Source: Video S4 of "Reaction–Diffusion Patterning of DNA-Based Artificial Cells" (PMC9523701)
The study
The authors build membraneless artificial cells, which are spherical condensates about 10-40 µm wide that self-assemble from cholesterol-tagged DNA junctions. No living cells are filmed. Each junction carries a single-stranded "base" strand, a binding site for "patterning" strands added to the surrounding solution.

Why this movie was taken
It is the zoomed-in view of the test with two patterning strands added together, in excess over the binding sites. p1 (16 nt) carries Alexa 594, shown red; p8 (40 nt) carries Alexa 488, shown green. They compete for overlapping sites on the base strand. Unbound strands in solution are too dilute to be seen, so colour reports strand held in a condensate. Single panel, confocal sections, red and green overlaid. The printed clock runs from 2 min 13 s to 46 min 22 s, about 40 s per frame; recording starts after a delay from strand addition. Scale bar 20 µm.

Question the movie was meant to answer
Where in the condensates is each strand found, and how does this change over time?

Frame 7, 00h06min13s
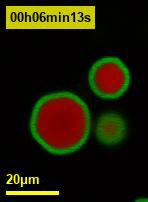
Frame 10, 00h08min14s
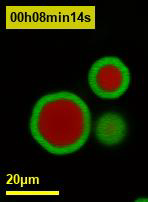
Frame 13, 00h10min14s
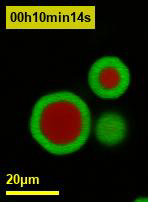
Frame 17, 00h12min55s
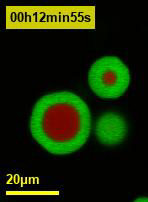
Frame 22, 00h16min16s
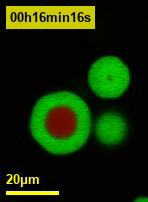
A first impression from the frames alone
Diffusion plus a fixed entry resistance may explain both fronts, including the one that never slows. The notes found it odd that p8's front in the larger condensate stays near 0.35 µm/min and then accelerates. I made a hand estimate with a shrinking-core model: p8 diffuses through a filled shell, with an added surface resistance, so speed = A/(r - r²/R + b·r²/R²). Using the notes' values with R = 11.5 µm, the steady phase is flat when b is roughly 2.6 µm of equivalent network and A is about 1.25 µm²/min. With no further fitting this gives about 0.47 µm/min at a 7-µm core and about 0.9 at a 3-µm core, as recorded. For the 15-µm condensate it gives about 0.46 and 0.54 µm/min for 8–10 and 10–13 min, against 0.45 and 0.54 recorded. It overestimates the small condensate's speed before 8 min and at the very end. A swelling-driven or exchange-limited front may therefore not be needed. The entry resistance itself is unexplained: it could be a surface layer, unstirred solution or local depletion. The rates come from the movie; the model and fit are inference from two objects.

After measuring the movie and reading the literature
Slow entry plus diffusion fits both fronts
The steady, then speeding-up advance of the long DNA strand into two droplets fits ordinary diffusion into a sphere with a slow step at entry, which the authors' own model already contains, but a slowly rising supply fits equally well and no single pair of values fits the 41 droplets tested in a wider view.

These condensates fill from the outside. The long strand p8 displaces p1 and leaves a shrinking red core. In the 11.7-µm-radius condensate the core shrinks at 0.34-0.39 µm/min for about ten minutes, then speeds up to 0.56; the smaller one goes from 0.36 to about 0.55. The observation holds in 2 of 2, apart from 'flat' being a slow rise.

The strong form of the explanation, one fixed entry resistance for all, does not hold. Across 41 condensates in the large view, one shared pair of values misses by 0.73 µm; a shared resistance with an individual diffusion term for each gives 0.28. In the three-strand movie (n=19) both the fitted resistance and the diffusion term grow with size. In the main movie the shared fit is good or poor according to a 0.2-0.4 µm choice of radius.

The weaker form does better. In a sphere a smaller core offers fewer sites to fill, which offsets the longer path, but pure diffusion still misses both fronts by 0.7-0.8 µm. Resistance at the rim brings this to 0.04 and 0.09 µm with nearly equal diffusion terms; resistance at the reacting front or a delay is worse, in 41 of 41 in the large view. The hand values are somewhat low: the large front would lag by 0.9 µm. One condensate given p8 alone behaves alike, so displacement of p1 is not needed. The outline barely grows, so swelling is not either. Halving concentration thins the shell 1.5-1.8 fold, as expected, though in a separate sample.

A slowly rising rim concentration fits the main movie equally well, and that is what the authors fitted: an entry rate of about 3.3e-4 per second for p8, drawn in Fig. 3a and plotted in Fig. S11. The idea is in the source paper in another mathematical form. What limits entry is untested, here and in what I opened there.

One lead is left, from one movie. At radii of 6-8 µm, 19 crowded condensates reach half radius in 9.5 min against 7.1 min in 20 sparse ones. Most of this follows a smooth trend across the field, 18 untouched condensates show no shadow from neighbours, and a depletion calculation falls short. Depletion is therefore not shown. A decisive test would stir the bath, or compare one condensate alone with a crowded layer, using full z-stacks.

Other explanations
1. The paper's slow rim equilibration: rim concentration rises as 1-exp(-kin t), kin about 3.3e-4 /s, about 50 min. Separately 0.040 and 0.078 µm, as good as b; shared 0.08-0.19. b wins in 30 of 41 S3 objects and by median in S5 (0.114 vs 0.139); S2 slightly favours the ramp (0.037 vs 0.047). In the small main condensate and the S3 median its rate hits the fit bound. Not separable here: 40%.
2. Local depletion by many sedimented condensates. FOR: at radii 6-8 µm, median time to half radius is 7.1 min in sparse (n=20) and 9.5 min in crowded (n=19) surroundings; size-corrected residual vs neighbour volume rho 0.39-0.52, n=88, and about 0.5 in the 28 with mostly free rims. AGAINST: a smooth field trend plus edge width raises R² from 0.69 to 0.92, leaving neighbour partial r 0.26-0.32; core offset toward neighbours absent in 18 untouched objects (median 0.02 µm, p=0.39). A column calculation with S3's load (78 µm) does not replace entry resistance (rms 0.98 µm); main movie 0.4 at best. Contributor 35%, sole cause 10%.
3. Unstirred layer round one sphere. INFERENCE: with D about 100 µm²/s in solution, b would be about 0.015R, some 20 times too small; b rising with R in S5 is its support. Sole cause 5%.
4. Off-equator section causing false acceleration. Both cannot be equatorial in one plane if both rest on the floor (inference). Small rim slightly less sharp (20-80% edge 1.70 vs 1.32 µm). A free offset improves the shared fit to 0.098 µm but puts 5.3 µm on the large, sharper one. Sole cause 15%; it limits trust in b.
5. Exchange-limited front: front-reaction fits poor in 2 of 2 main, 41 of 41 S3; S2 (n=1) has the shape without p1. 5%.
6. Swelling-driven ballistic front: outline grows only about 11.85 to 12.05 µm. Under 5%.

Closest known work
PMC9523701 (source, opened): the nearest. Same system; diffusion, binding and entry rate fitted to these fronts. Differs in using a relaxing rim concentration instead of a fixed flux resistance. What is left as new: only an alternative rim law that fits about as well, and an unexplained position dependence in one field. PMC12373509 (passages read): invader fronts in DNA condensates advance linearly in time, attributed to about fourfold swelling and an arrested-to-dynamic transition; here the outline hardly grows and the front accelerates. PMC7912653 (DNA gel microbeads with strand-driven swelling; abstract only). The shrinking-core law with film resistance is textbook chemical engineering (established knowledge); my one search for it returned no relevant paper.

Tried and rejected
Pure diffusion, pure delay and front-reaction resistance fit worse. Column depletion fails as a replacement for entry resistance; it assumed one D_out, a coarse A grid and, for the main movie, a made-up population. Neighbour shadow on untouched condensates: null, n=18; the offset over all 88 (median 0.24 µm toward neighbours) may come from contacts; residual speed also correlates with free rim (rho -0.35), but not with edge sharpness (rho 0.04). Fixed off-equator offsets did not rescue a shared no-resistance fit. Red half-level radius dropped for small cores because its normalisation fails. S1: 16 of 19 objects not fitted, 3 poor.

